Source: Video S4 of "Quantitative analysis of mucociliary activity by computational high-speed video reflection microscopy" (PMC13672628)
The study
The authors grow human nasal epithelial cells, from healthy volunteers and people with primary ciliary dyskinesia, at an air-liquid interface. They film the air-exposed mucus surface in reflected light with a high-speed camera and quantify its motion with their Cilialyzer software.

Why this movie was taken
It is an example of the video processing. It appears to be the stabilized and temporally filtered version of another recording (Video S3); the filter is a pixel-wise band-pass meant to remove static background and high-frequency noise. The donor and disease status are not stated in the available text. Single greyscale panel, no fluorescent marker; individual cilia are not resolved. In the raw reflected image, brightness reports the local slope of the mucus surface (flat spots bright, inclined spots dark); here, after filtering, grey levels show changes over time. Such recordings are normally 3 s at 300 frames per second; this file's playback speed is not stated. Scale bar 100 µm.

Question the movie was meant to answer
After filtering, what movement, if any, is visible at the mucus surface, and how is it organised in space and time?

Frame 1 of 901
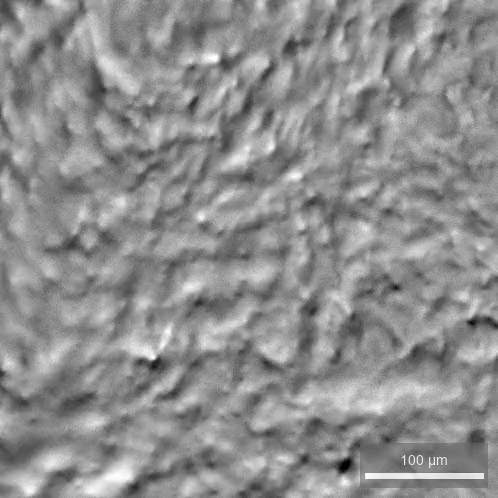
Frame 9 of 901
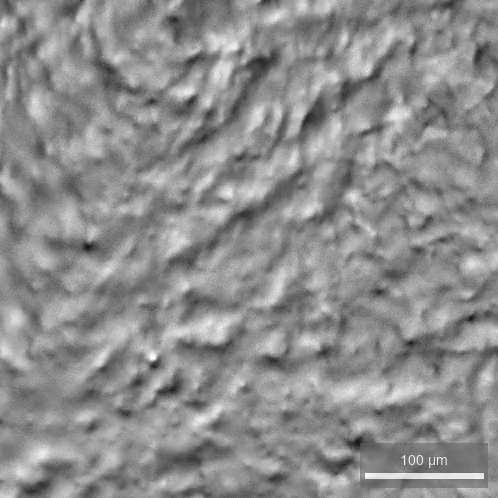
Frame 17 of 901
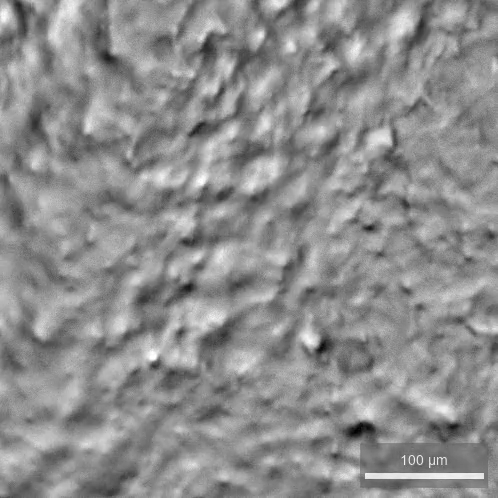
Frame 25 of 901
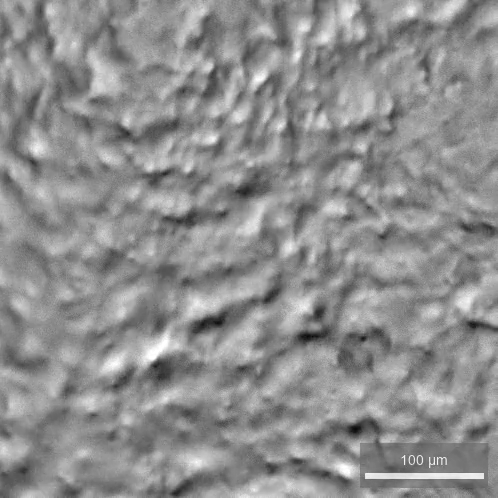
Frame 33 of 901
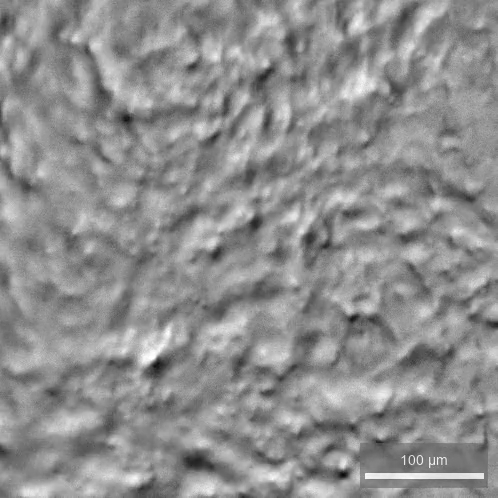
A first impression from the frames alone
Curved waves may converge on, or circle, a quiet patch. Bands below and beside the patch bend around it throughout the movie (clear near frames 463, 515, 669 and 849). The notes attribute the curvature to bending around weak drive. They also measured mean travel toward the upper flank everywhere, so arcs below the patch should be moving toward it. That raises the possibility that the patch is a wave sink or the core of a turning beat pattern instead of an obstacle. Converging pushes could pile up mucus there, and thicker mucus would itself damp the ripples. The arcs are visible; convergence is an inference.

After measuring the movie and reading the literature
Curved ripples around a flat mucus spot
In one film of cultured nasal cells, mucus ripples look curved around a calm, flat spot; they lean slightly toward it but mostly travel past and through it, so it is not a sink or a spinning core, and why they curve there is unsettled.

What cannot be settled comes first. No slope or height map and no transmitted-light view of this spot exist in the files, so the cause of the curved ripples is untested. Everything below concerns one patch in one recording.

The film shows the air-facing mucus of a human nasal culture rippling at about 9 Hz. Bands do bend around a quiet patch near the upper left, and the raw recording contains them, matching at 0.98 in 3 of 3 frames.

The patch is not a wave sink. A sink takes in waves from every side; here waves still leave upward through its top edge in 4 of 4 frequency bands. The inward component around it is 0.25, where a synthetic sink gives 1. That lean is nevertheless persistent: inward in 4 of 4 time quarters, though only in the lowest 2-5% of random discs and on a ring chosen after looking. Wave power is 55.6% toward the patch on the west and 56.1% on the east, inward in 3 of 4 and 2 of 4 quarters. A rotating core is not supported either: phase winding is near one at one radius, 0.3-0.4 at others, and random loops come close; circulation is near zero except at the smallest ring. Slow surface texture drifts upward at about 9 µm/s on both flanks; tracking beneath the patch is too weak to exclude slowing.

The imaging method explains the quietness fairly well. Flat mucus looks bright, and the patch is bright in the raw film. On flat mucus the basic rhythm should fade and its second harmonic stand out; this is inference. Across the field, ripple power falls with brightness (rho -0.66) and harmonic share rises (0.42), neither matched in 400 shifted maps; the patch core's harmonic share is reached by only 5 of 84 equally weak boxes. Thicker mucus could also damp the ripples.

Whether optics also bends the bands is open. Field-wide, bands follow brightness contours (0 of 600 shifts; 61 of 78 windows within 45°, p=0.028). Beside the patch the match is poor: 13 of 20 windows, near chance. My shading model did not reproduce the inward lean, and S1/S2 shows no alignment beyond chance.

The source text and supplement do not mention this patch; figures were available only as captions. Circular ciliary domains with circulating mucus are known. What remains is a weak inward lean at one flat spot, needing height maps and more patches.

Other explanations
1. Real partial steering toward the patch (beat direction or mucus-height refraction): about 35% as a contributor. For: inward in 4 of 4 quarters and bands; 55.6% W and 56.1% E toward the patch; shading model fails to give it. Against: ring picked after looking, only lowest 2-5% of random discs, W inward in 3 of 4 and E in 2 of 4 quarters, waves leave upward through the patch.
2. True sink with mucus piling up: about 5%. Against: inward 0.25 of 1, upward exit, upward slow drift on both flanks. Apparent slowing under the patch would fit, but tracking is too weak; thickness not measured.
3. Rotating core/spiral: about 5%. For: winding near +1 at one radius, circulation -0.17 at r=42. Against: other radii and quarters differ, circulation near 0 at r=55-85. Only 3 s.
4. Damping by thicker mucus or weak ciliary drive: about 35% as a contributor to quietness; the paper reports damping under thick droplets. Not separable here by amplitude; does not itself predict the extra harmonic.
5. Filter artefact: excluded as main cause, raw match 0.98.

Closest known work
Nearest opened: PMC5799192 (passages): circular ciliary-beat domains, 10 µm to whole-culture radius, driving circular mucus swirls in bronchial cultures. Same kind of structure as proposed; here no stable circulation. Left as new: only a weak, unexplained inward lean of waves beside one flat spot. PMC7242329 (passages): model of swirls and aligned flow; no slope imaging. PMC8827335 (passages): reflection microscopy of tracheas; broad wavelet directions, mean wave nearly along mucus transport, as for the shared upward direction here; artefact not discussed in the passages read. PMC13672628 (opened): source, same movie. PMC11444503 and PMC4975472: search hits only.

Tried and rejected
A check's west-flank 51.7% had a one-bin flip error; corrected to 55.6%, so "no net inward power" is withdrawn. First-to-last registration showed zero drift because fixed specks dominate; texture tracking with a converging-flow control replaced it. Winding of +1 depends on radius and time. Shading-predicted travel bias not significant. Optical origin of the arcs was first put at 65% and lowered after the local test (13 of 20 windows). S1/S2 run failed on memory, repeated.

